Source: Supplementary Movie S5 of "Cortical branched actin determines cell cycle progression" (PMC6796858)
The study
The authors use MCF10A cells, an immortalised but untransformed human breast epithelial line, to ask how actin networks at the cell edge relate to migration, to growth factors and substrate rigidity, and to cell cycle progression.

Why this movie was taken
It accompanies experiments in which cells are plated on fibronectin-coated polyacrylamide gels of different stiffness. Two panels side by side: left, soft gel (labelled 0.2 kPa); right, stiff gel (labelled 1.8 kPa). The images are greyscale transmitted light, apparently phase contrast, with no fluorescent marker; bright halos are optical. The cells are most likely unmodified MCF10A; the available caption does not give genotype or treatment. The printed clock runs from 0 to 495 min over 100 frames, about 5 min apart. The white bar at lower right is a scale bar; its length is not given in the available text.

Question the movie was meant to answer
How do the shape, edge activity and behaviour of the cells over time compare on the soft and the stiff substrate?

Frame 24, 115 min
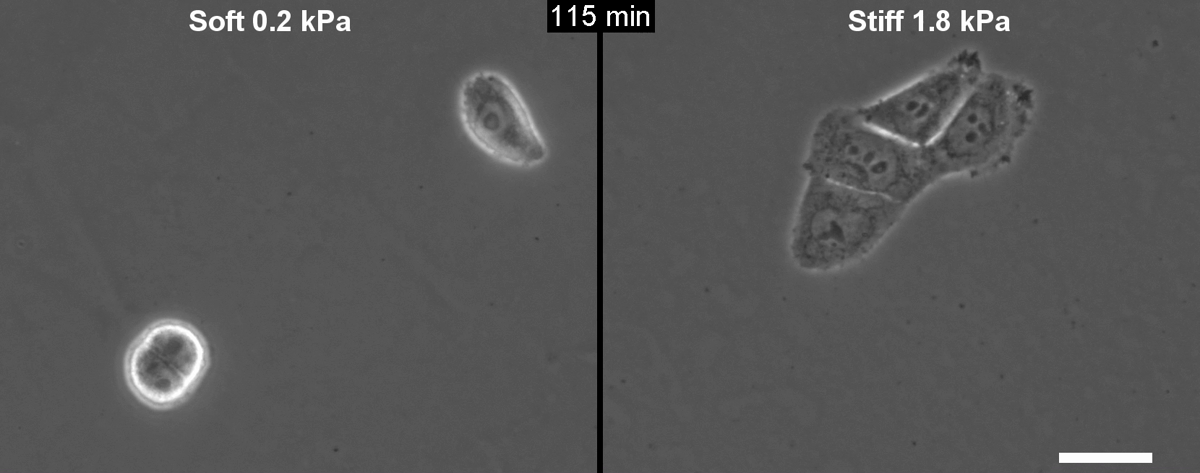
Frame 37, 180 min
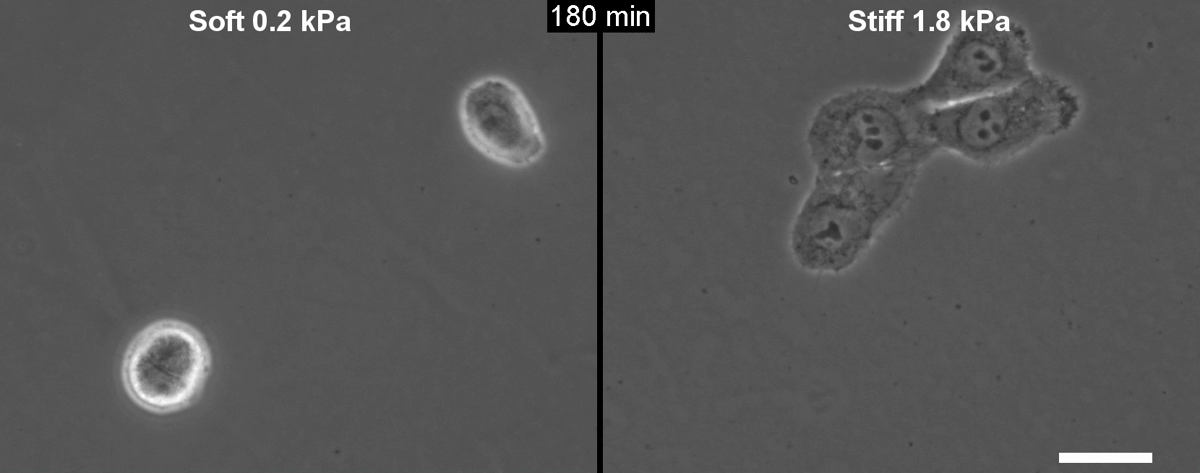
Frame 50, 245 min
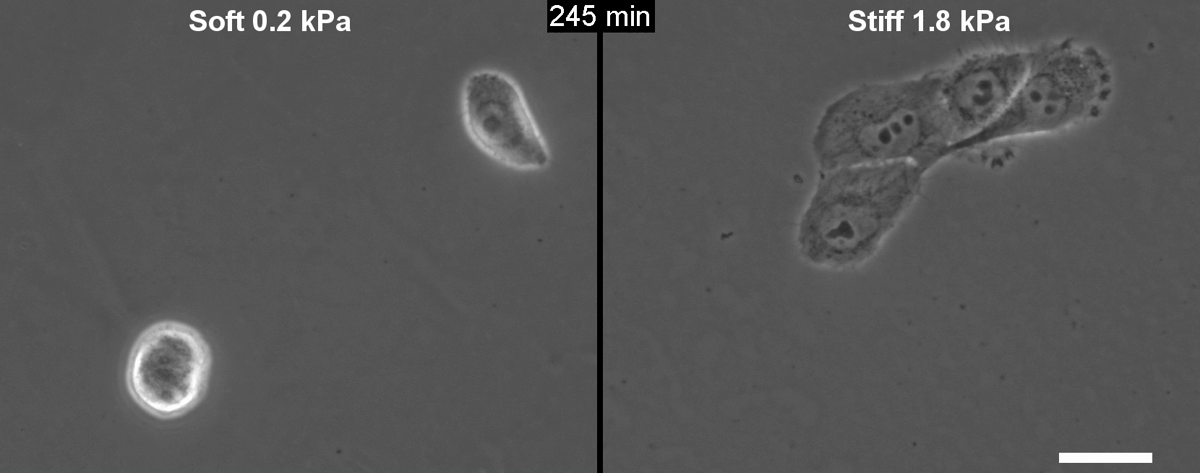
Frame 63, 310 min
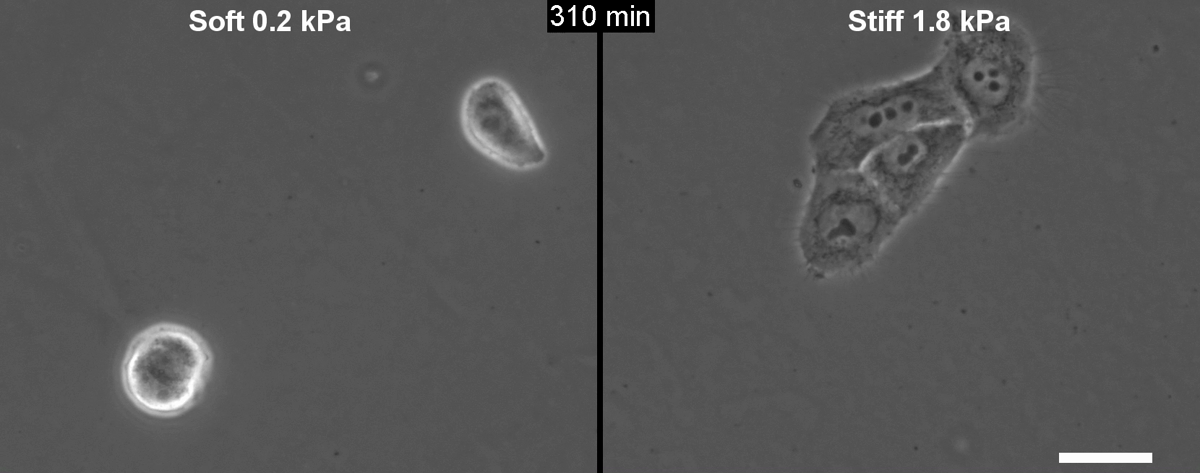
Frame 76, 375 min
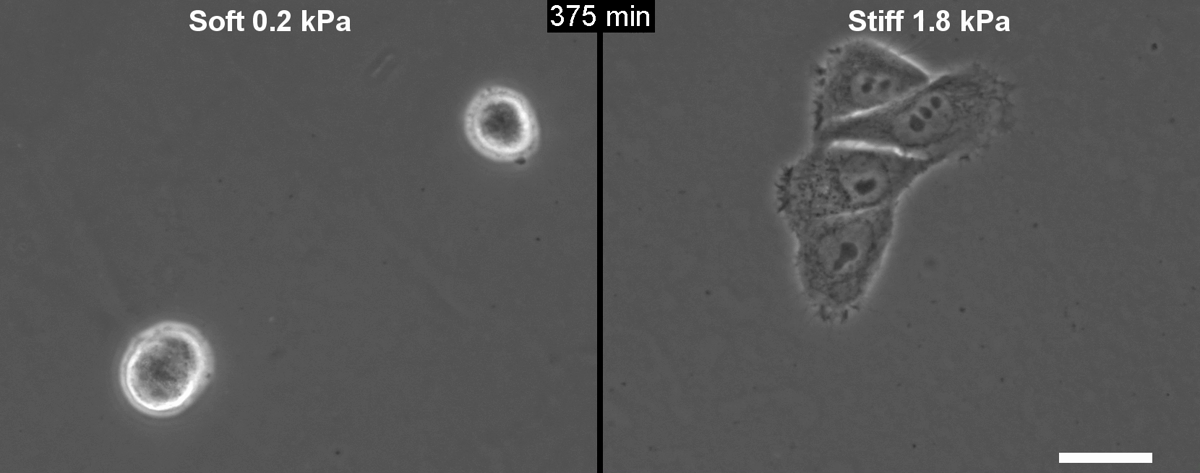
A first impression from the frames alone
The boundary inside the soft-gel pair fades, leaving one notch that closes late: compaction, stacking or cell-in-cell uptake. Seen: at 115 to 180 min a straight seam divides the mass into two similar halves. By about 245 to 265 min it is hard to see and the interior is granular. From about 325 to 465 min a single inward notch or arc persists on one side of the bright rim, clearest at about 380 and 410 min. By 480 min the outline is a smooth ellipse. The notes call this mass unchanged, but its internal organisation changes over hours. Known: weakly attached epithelial cells can compact through cadherin contacts, and MCF10A cells can undergo entosis when matrix attachment is lost. Inference: one cell is wrapping over, climbing onto or entering the other. A seam tilting out of the focal plane is the simplest alternative.

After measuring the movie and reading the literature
Touching cell pair's boundary blurs, perhaps by tilting
On a very soft gel, one pair of rounded breast cells stays pressed together for over six hours while the line between them blurs; a similar line seen later, slightly to one side, suggests a tilting contact rather than one cell eating the other, but this was not tested in depth.

What is missing comes first. Tilt, overlap and uptake can only be told apart in depth, and this is one pair in one focal plane without labels. No other of the four movies shows soft gel.

A compact pair of MCF10A cells on 0.2 kPa gel was said to lose its internal boundary, leaving one notch that closes, as if one cell were wrapping over or entering the other. The fading is real; permanent loss is not shown.

The pair has a history. One cell of the starting pair cleaves at 30 min. The large neighbour rounds at 75-100 min, bright out-of-focus structure covers the mass at 105-110 min, and at 115 min about a third of the area is gone. Gel marks match across the jump with a 3-pixel shift, so the field is the same. That a mitotic-looking cell came off is inferred; a pause in recording is possible.

What remains is an oval with a straight double dark seam. One line fades by about 165 min; the other moves about 1.7 µm to the lower left by 235 min. Around 250-265 min contrast along the seam equals that in control directions. Later it is above control in 10 of 10 printed frames, though three are below 1.2 times control, and by eye a parallel line is visible at 395, 430 and 440 min. Continuity across the gap is inference. Persistence of the brightness profile does not prove it: correlation is 0.94 along the seam angle, but 0.87-0.92 at several others.

Early dips lie at both seam ends. Later one dominates: the upper-left dip is deepest in 11 of 13 sampled frames from 250 min, against 1 of 7 before. It does not clearly close, for a dip remains in the last frame. The late smoothing is largely a turn of the long axis. Granularity does not rise and area grows 19%.

A contact that tilts or curves as the pair settles fits best, at about 62%. Partial overlap is the same geometry taken further. Uptake is unlikely, since no closed vacuole outline or crescent nucleus was recognised. Mitosis-linked entosis is known in other epithelial cells, but only the setting is alike. A compact pair in Movie S1, under CK-666, keeps a clear seam, so blurring is not general.

The paper passages read say only that cells on soft gel spread and migrate poorly; Fig. 5 plots cycling against stiffness. Interest is low.

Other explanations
(a) Partial wrapping or stacking, one cell over the other: tilt taken further. For: curved arcs, a central disc with a crescent at upper right at 380 min, a one-sided notch late. Against: footprint grows 19% rather than falls. About 20%; not separable from tilt without z.
(b) Cell-in-cell uptake. For: weak adhesion; mitosis is a known trigger; the late arcs do not exclude a beginning. Against: no closed vacuole outline or crescent nucleus recognised by eye; a line at seam angle late on; a rim dip in the last frame. About 6%.
(c) Focus or optical height change alone. For: one plane only; background focus measure not validated. Against: the line moves sideways while background contrast is stable. About 10%.
(d) Boundary truly lost (fusion). For: contrast at control level at 250-265 min. Against: line again later. About 2%.

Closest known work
Nearest opened: PMC5505699 (passages), mitosis-driven entosis in Cdc42-depleted 16HBE and some cancer lines, where one daughter may penetrate the other or a neighbour. Same: weakly attached epithelial cells around division. Differs: internalisation is demonstrated there with confocal and 3D electron microscopy; here it is not seen, and the cells are MCF10A on soft gel. Left as new: only a seam that blurs and probably shifts in one unlabelled pair.
Abstract openings only: PMC10104879, mitotic cells reduce matrix adhesion and strengthen neighbour adhesion; PMC4696517, rounding MDCK cells pushed out of confinement. Both bear on the cell loss, not the seam. PMC7026421: search entry only. Rotation of cell pairs is recalled from memory; checks found no matching pair study, only a confined-sheet model (PMC4686989, not opened).

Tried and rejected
Splice to another field at frame 24: rejected, the same gel marks re-register.
First crops cut off the top of the mass; redone (then 5).
Increased granularity: not found.
Gross defocus: not supported, but the measure was not validated.
Line test: best-angle contrast is 0.16-0.42 on the obvious bright seams of frames 1-17 and 0.10-0.20 on the later pair. It responds to a visible seam, but has no formal null distribution, and it is weak on the visible doublet at 135 and 160 min (1.07, 1.02).
Using 120-140° alone as the control for profile persistence: withdrawn, since other angles also correlate highly.
Debris disturbs background values at frames 98-99.

